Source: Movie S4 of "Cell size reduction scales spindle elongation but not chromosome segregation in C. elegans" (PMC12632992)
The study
The authors film living C. elegans embryos by lattice light-sheet microscopy and measure cell size, the mitotic spindle and chromosome movement in each cell over the early divisions. They compare wild type with embryos whose size was manipulated by feeding the mothers RNAi.

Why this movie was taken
It is the example recording of c27d9.1(RNAi), one of two RNAi treatments used to alter embryo size. Green is GFP::γ-tubulin, marking centrosomes. Magenta shows both mCherry::histone (chromosomes) and mKate2::PH (cell membrane). Upper panel: a two-dimensional view, included so that the weak chromosome signal can be seen. Lower panel: maximum Z-projection of the same embryo. Filming starts at the 2-cell stage, uncompressed, at 20°C. Stated time resolution is 10.3 s; the file has 252 frames, so it may skip time points. The printed clock runs from 00:00:00 to 02:51:29. Scale bar 10 µm.

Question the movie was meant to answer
How do the cells, their centrosomes and their chromosomes look and change over the early divisions in an embryo given this treatment?

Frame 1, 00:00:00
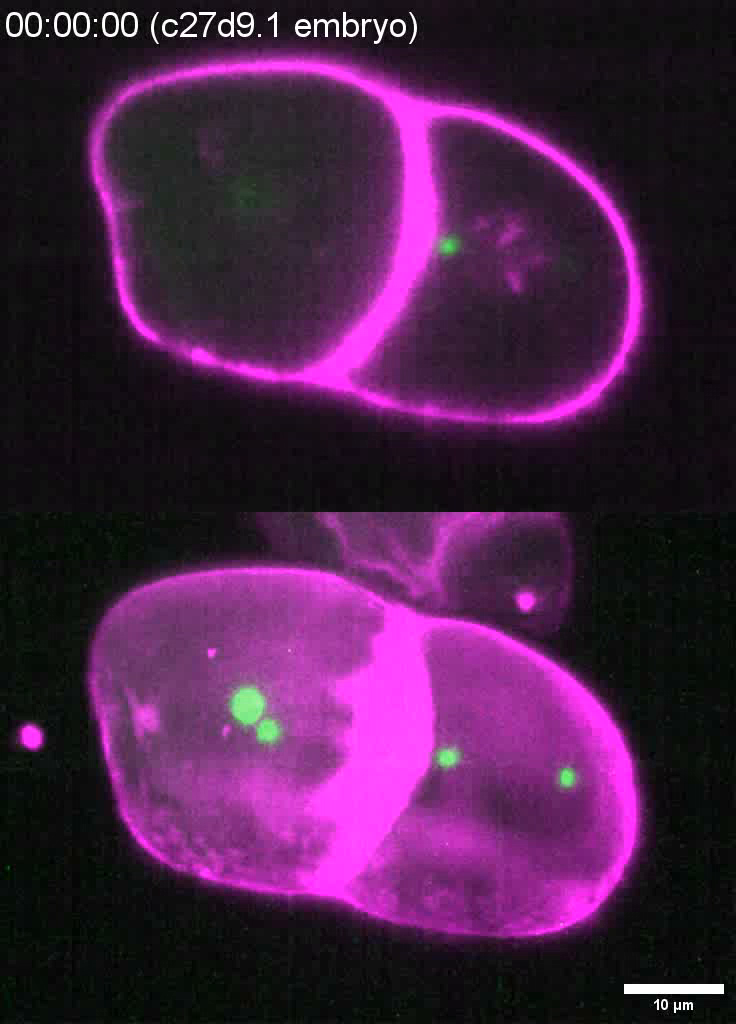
This embryo has just made its first asymmetric decision: the zygote has split into a larger anterior cell, AB, and a smaller posterior germline cell, P1, which meet at a boundary that bows toward P1. In normal embryos, AB divides about two minutes before P1, its spindle lies across the long axis, and P1's spindle rotates onto that axis. Cells then halve without growing, so each spindle must work in a shrinking volume. Knocking down C27D9.1 in the mother is reported elsewhere to enlarge embryos (PMC12131072), and this one spans roughly 58 µm against the usual 50. The movie asks how spindles and chromosomes behave from that starting size.

Both cells are entering or already in mitosis. In P1, γ-tubulin marks two centrosomes about 12 µm apart in projection, one close to the AB boundary and one toward the posterior, so the axis is already set lengthwise. Histone between them appears as separate condensed rods not yet gathered into a plate, which fits late prophase or prometaphase. AB's centrosomes nearly overlap in projection, so its spindle probably points largely through the depth of the embryo. They look larger than P1's, consistent with AB recruiting more γ-tubulin and running ahead, but its chromosomes are too faint to stage.

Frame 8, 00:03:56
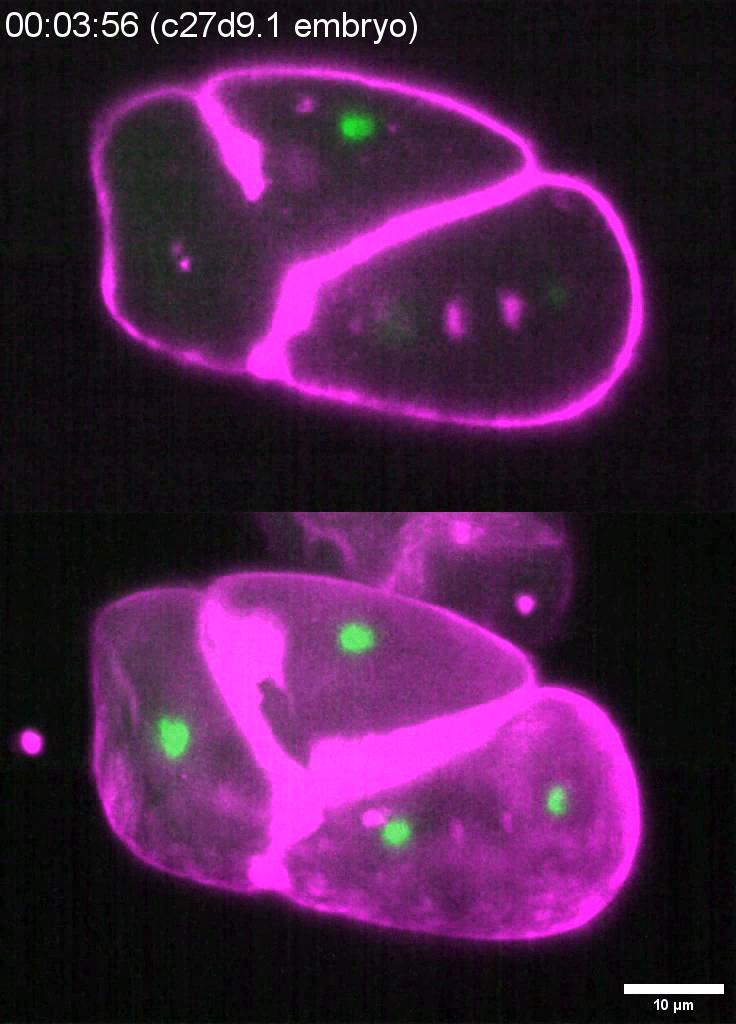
AB and P1 both move from chromosome alignment to segregation, with AB ahead by roughly a minute or more, as its larger centrosomes suggested. AB's centrosomes swing out of overlap to about 20 µm apart in projection, with two histone masses between them by 2:34. Confined by the eggshell, the elongating cell skews, and its posterior end slides over P1, tilting their shared boundary. In normal embryos this places ABp dorsally. The furrow then cuts in from the side away from P1, and at this plane it has not yet closed.

P1 forms a tight plate by 1:53. Its sister chromatids start to part around 2:34, probably as separase cuts cohesin, and now lie about 5.5 µm apart, having gained roughly 4 µm in the last 41 s. Its centrosomes meanwhile spread from about 11 to 16 µm, so spindle elongation contributes much of that separation, probably through cortical dynein pulling on astral microtubules. AB's γ-tubulin has become irregular, consistent with pulling forces beginning to tear the centrosomes apart at mitotic exit.

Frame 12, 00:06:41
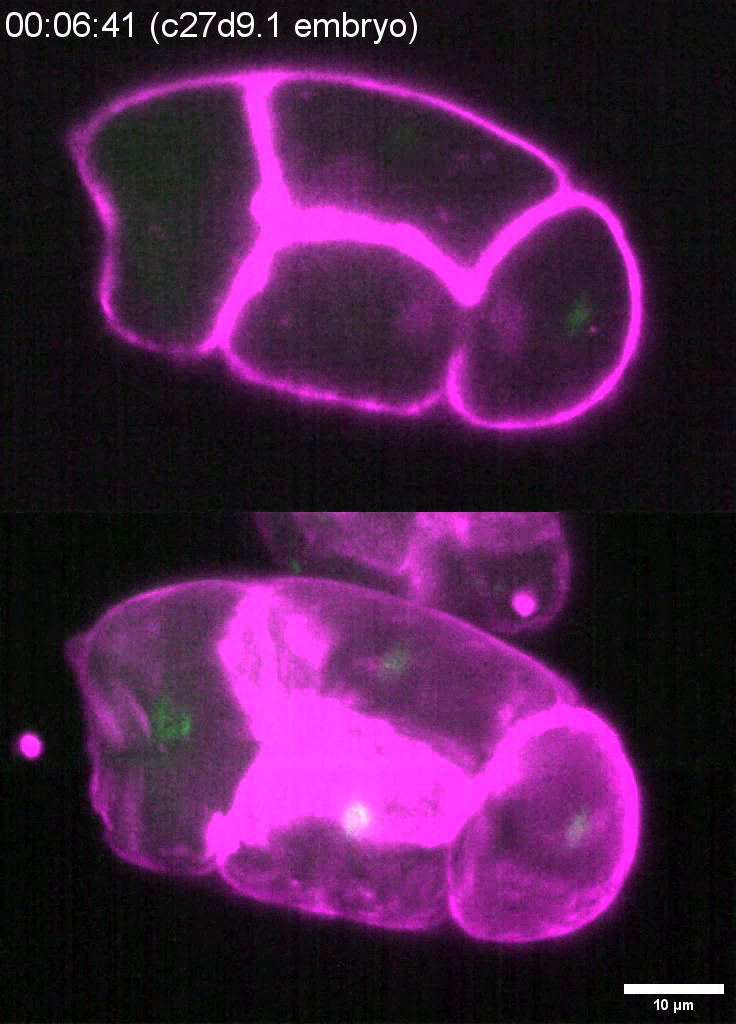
P1 completes anaphase and begins splitting into EMS, on the AB side, and the germline cell P2, giving three lineages plus ABa and ABp: AB's furrow has crossed this plane by 4:38. P1's membrane first folds inward where it touches ABp by 5:19, then from its free side by 6:00. By 6:41 the two folds nearly meet but have not joined, more than 2 min behind AB. The off-centre cut leaves P2 smaller, as expected from PAR-dependent spindle displacement.

P1's centrosomes spread from about 16 to 22 µm, most of it by 6:00. The pole-to-chromatin distance in P2 grows too, from about 4.5 to 7 µm, so the chromosomes are not drawn to the pole; cortical pulling probably carries the centrosome outward.

Histone stays compact until 6:00, then becomes rounder and more diffuse on both sides of the furrow, consistent with decondensation and nuclear reformation. The AB daughters' γ-tubulin dims and ABa's spreads into fragments, as pericentriolar material disassembles.

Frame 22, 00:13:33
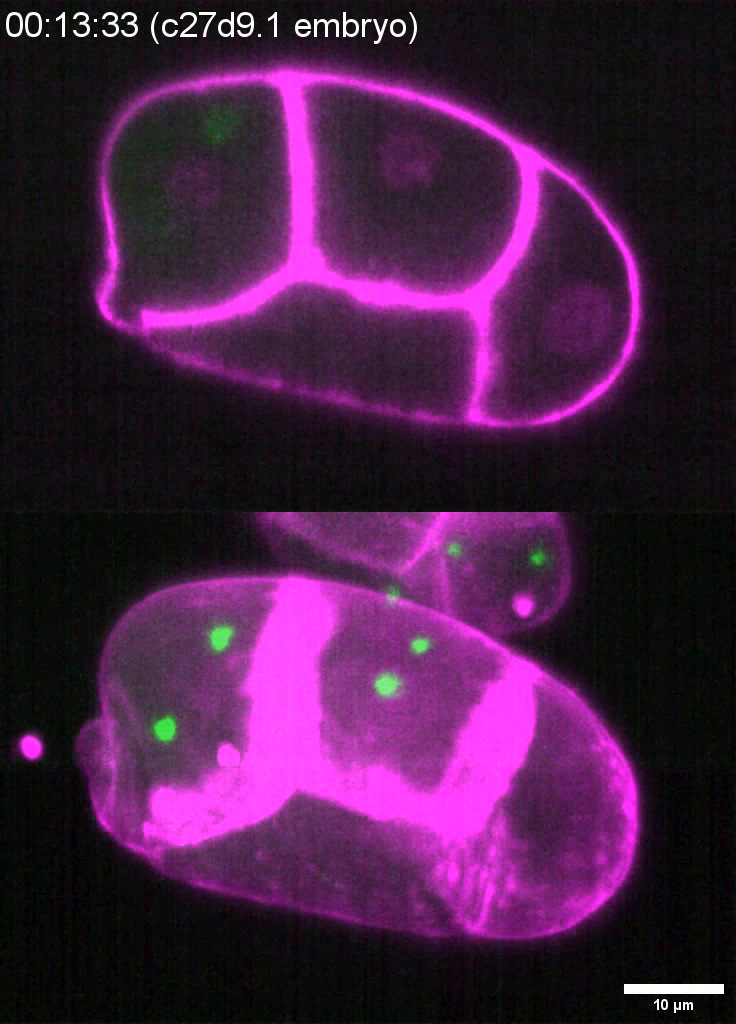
The four-cell embryo passes through a short interphase, and the AB daughters, ABa and ABp, are first to rebuild centrosomes for mitosis. P1's furrow has crossed this plane by 7:22, and γ-tubulin disperses, lingering as a hollow ring in EMS until about 8:45. Small paired foci then appear in ABa and ABp by 10:07 and brighten through 13:33, probably as PLK-1 and SPD-5 promote pericentriolar assembly. ABa's pair spreads from about 3 to 11 µm in projection and flanks its nucleus, while ABp's reaches only 5 µm, though some of its separation may run in depth. Dynein at the nuclear envelope and cortex probably moves them. ABp's histone turns from diffuse to clumped between about 10:48 and 12:11, so its chromosomes are already condensing in prophase.

EMS and P2 still show no clear foci, so the lineages remain asynchronous. P2's histone fills a large, round, diffuse nucleus.

EMS's tapered tip extends forward beneath ABa. ABp's border with P2 now bows toward P2, consistent with rising cortical tension as ABp nears mitosis.

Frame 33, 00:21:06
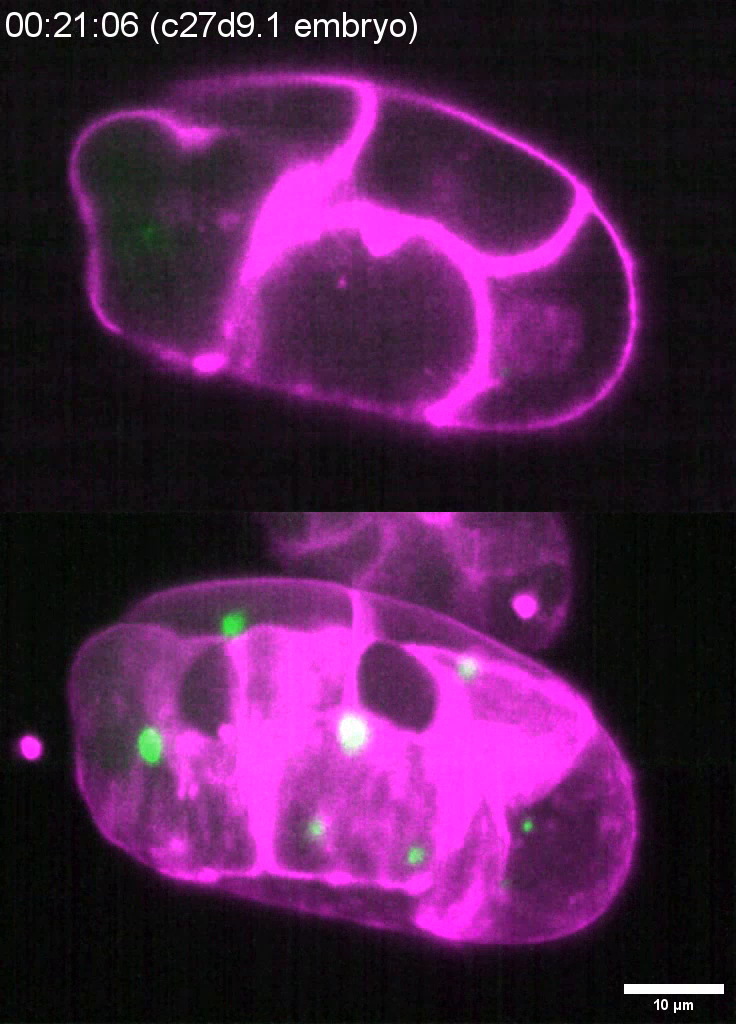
ABa and ABp go through mitosis together and skew as they divide, setting up the embryo's left-right arrangement. ABp's chromosomes are short rods at 15:37, a compact mass at 16:18 and a round disc about 4.5 µm wide at 17:40, which fits a metaphase plate seen face-on. The centrosome pairs nearly overlap in projection at 16:18-17:40, so both spindles have turned into the depth, probably along the left-right axis. Between 18:22 and 19:44 the pairs swing apart to about 13 µm in projection, tilting the same way, with one pole anterior-ventral. Smaller compact histone masses in ABa at 19:03 and ABp at 19:44 fit sister sets in anaphase. In normal embryos chiral actomyosin flows drive this skew (PMC7394549) and left daughters end up ahead of right. The furrows are cutting across the depth: new membrane surrounds a dark oval opening in each cell at 21:06, so cytokinesis is unfinished.

EMS follows: its foci appear by 14:56 and reach about 11-12 µm apart by 18:22, roughly lengthwise, as expected if P2's Wnt signal orients its spindle. EMS also rounds and its anterior tip retracts as an ABa daughter pushes ventrally. P2 is last, with small foci clear at 19:44 and its nucleus still large.

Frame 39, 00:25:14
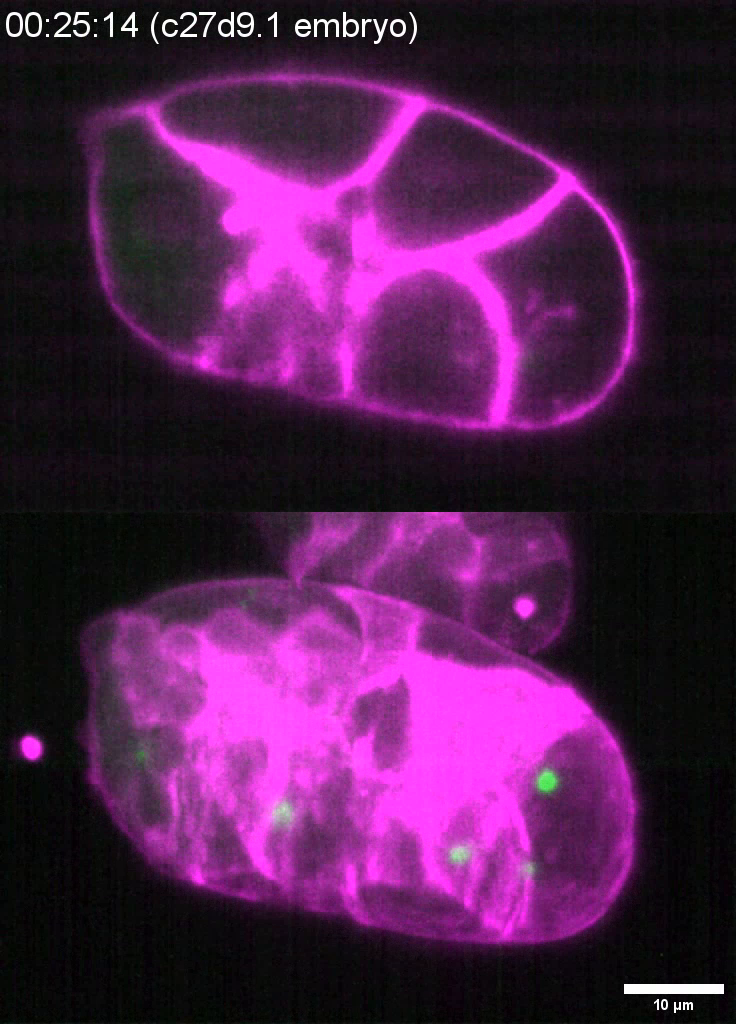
The six-cell embryo finishes the second AB division, then EMS divides along the embryo's length into MS, on the anterior side, and E, beside P2. In ABa and ABp, the dark openings were cytokinetic rings seen nearly end-on. ABp's narrows from about 8 to 2-3 µm by 23:10, then closes, probably through actomyosin constriction. Their γ-tubulin fades almost completely by 25:14 as pericentriolar material disassembles.

EMS holds its centrosomes about 9-11 µm apart until 22:29, then they spread to about 17 µm by 24:32 and 18 µm now. That fast phase suggests anaphase, roughly 3-4 min behind the AB daughters, though its histone is too faint to confirm it. EMS's free ventral surface dents at 24:32, and 41 s later new membrane crosses it in this plane.

P2 remains last. Its histone condenses from diffuse to clumped by 23:10 and into short rods now, fitting late prophase or prometaphase. Its brightening centrosomes lie about 9 µm apart, one against the E border.

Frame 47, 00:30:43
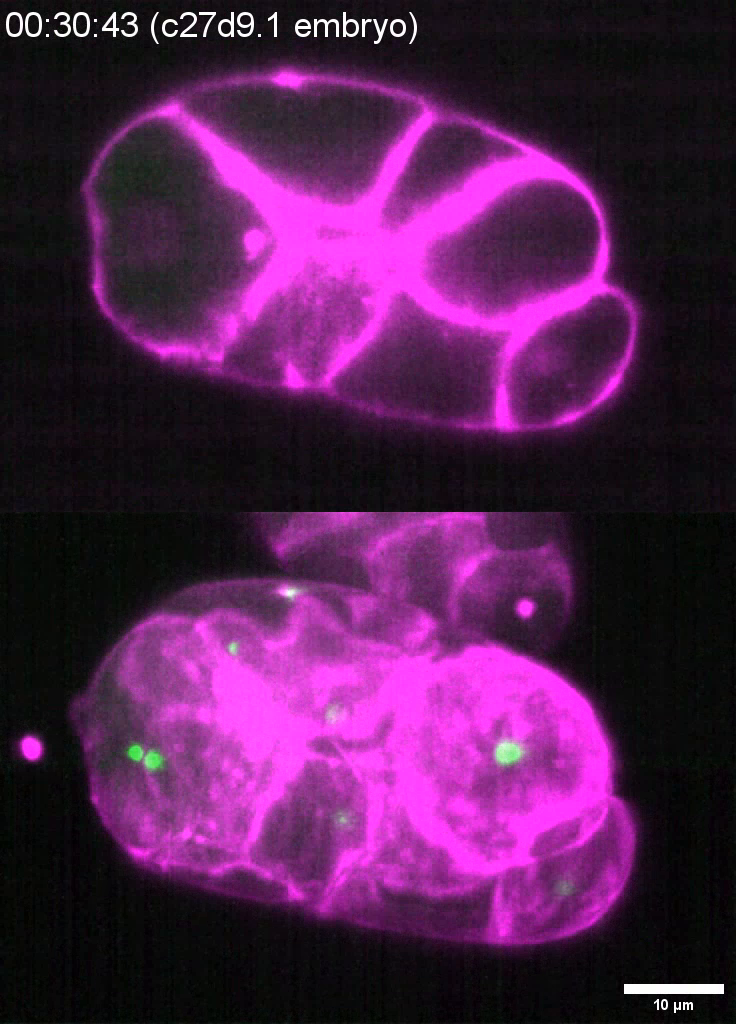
P2 completes the last division of this round, giving the larger C and the smaller germline cell P3. Its histone rods gather into a plate by 26:36 while its centrosomes stay about 9 µm apart. By 27:58 the centrosomes span about 12 µm in projection and a shorter, compact histone set lies close to the pole near E, fitting anaphase with the other sister set largely outside this plane. The poles reach about 13 µm at 28:40 and stop near 14 µm by 29:21, so elongation is fast and brief. P2's free posterior surface flattens at 28:40, furrows deeply by 30:02 and is crossed by membrane in this plane at 30:43.

The centrosome that lay against E ends up in P3, which stays in contact with E. In normal embryos a signal from EMS reverses P2's PAR polarity this way (PMC12632793), which keeps the germline beside the gut precursor. C keeps the larger, brighter centrosome, while P3's dims.

EMS's γ-tubulin fades after its division. In the AB descendants, small foci appear by 27:17 and brighten in close pairs, probably centrosome maturation for the next mitosis.

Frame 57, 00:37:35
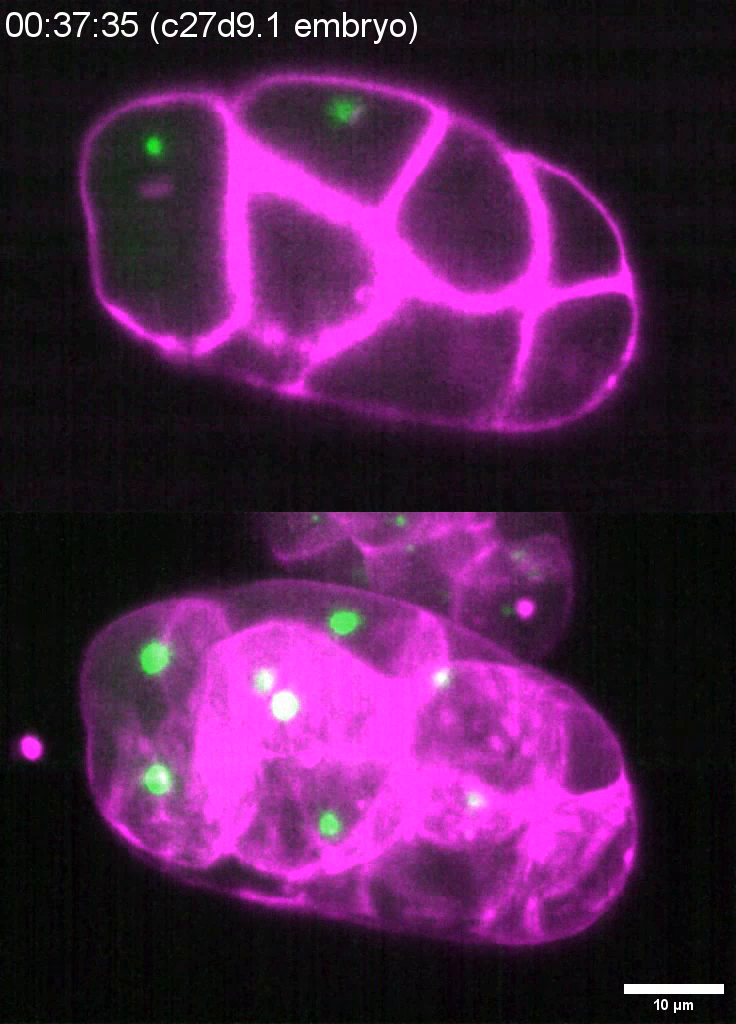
The four AB descendants are taking the lead again, building centrosomes and entering mitosis together about 18 minutes after their mothers divided. The anteriormost one can be staged. Its centrosome pair spreads in projection from 2 µm to 10 µm by 34:09, flanking the nucleus as histone turns from diffuse to clumped. The poles then draw in to about 7 µm as histone forms a bar by 35:32, fitting nuclear envelope breakdown and metaphase. Between 36:13 and 37:35 the poles spread from 8.5 to 12 µm, the cell lengthens along that axis and a histone bar lies nearer one pole. This suggests anaphase, with the other sister set outside this plane. Further bright foci are probably the other AB cells' poles, but overlap in depth obscures their pairing.

C and P3 meanwhile leave mitosis: their γ-tubulin disperses, and the groove between them flattens by 34:09, probably as cortical tension relaxes and adhesion spreads. An ABp descendant occupies more of this plane as C's profile shrinks. MS and E cannot be staged.

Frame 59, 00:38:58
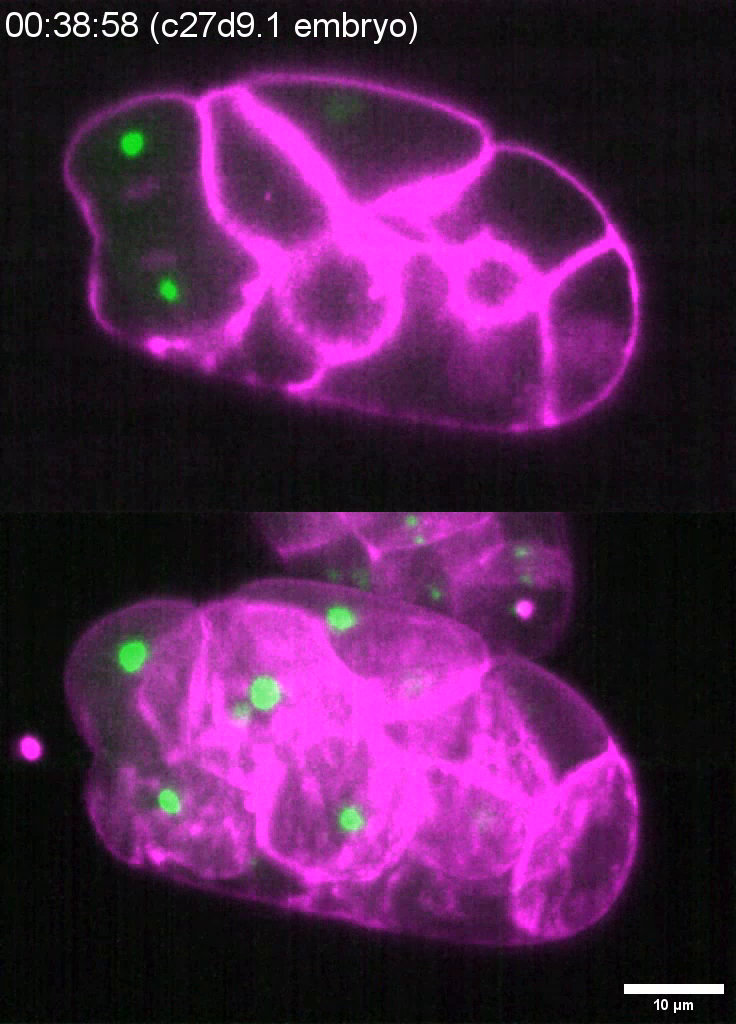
The AB descendants enter late anaphase nearly together, and the anteriormost cell now shows both sister sets, confirming the anaphase inferred earlier. Its poles spread in projection from about 12 to 14 µm by 38:16, then only to 15 µm. The histone bars are already about 7 µm apart at 38:16 and gain little more, so the fast phase is ending. Its free surface indents between the sets at 38:58, probably as Rho-driven actomyosin starts the furrow.

Pole positions suggest two more oblique divisions alongside it, each lengthening from about 13 to 15 µm. In the middle one, membrane now separates a dorsal part from a rounded ventral part in this plane. The posterior one's γ-tubulin dims, and its large profile shrinks to a small round section, either a daughter's edge or a closing ring. C fills the vacated space and meets the dorsal AB cell. Diffuse nuclear haze in the ventral EMS descendant and P3 suggests they remain in interphase.

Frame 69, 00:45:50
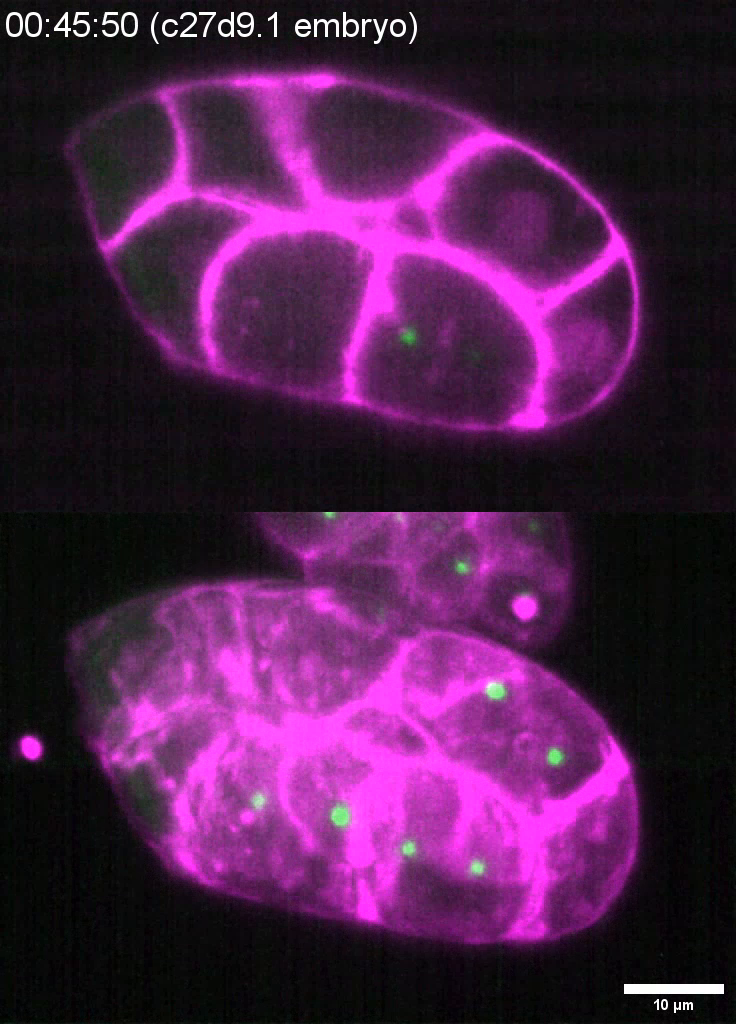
MS and E now take over mitosis from the AB descendants, with C close behind, so the lineages remain staggered. The anteriormost AB cell's furrow spans this plane by 41:01, and the indented anterior surface smooths as its daughters spread. AB γ-tubulin fades almost completely by 45:50. The small posterior ring closes or leaves the plane by 42:24.

E's centrosomes, 9 µm apart in projection, lie nearly dorsoventral at 42:24 and lengthwise by 44:27, turning by about 45° in the last 41 s. This fast rotation is probably driven by cortical dynein, perhaps guided by Wnt signalling. By 45:50 the poles draw in to about 7 µm, while diffuse nuclear histone gives way to a small clump between them, fitting nuclear envelope breakdown and prometaphase. MS's pair narrows from about 9 to 7 µm by 44:27, suggesting it is slightly ahead, though its chromosomes are too faint to stage.

C's centrosomes brighten and spread to 9 µm around a still-diffuse nucleus, consistent with prophase. P3 shows no foci and remains last.

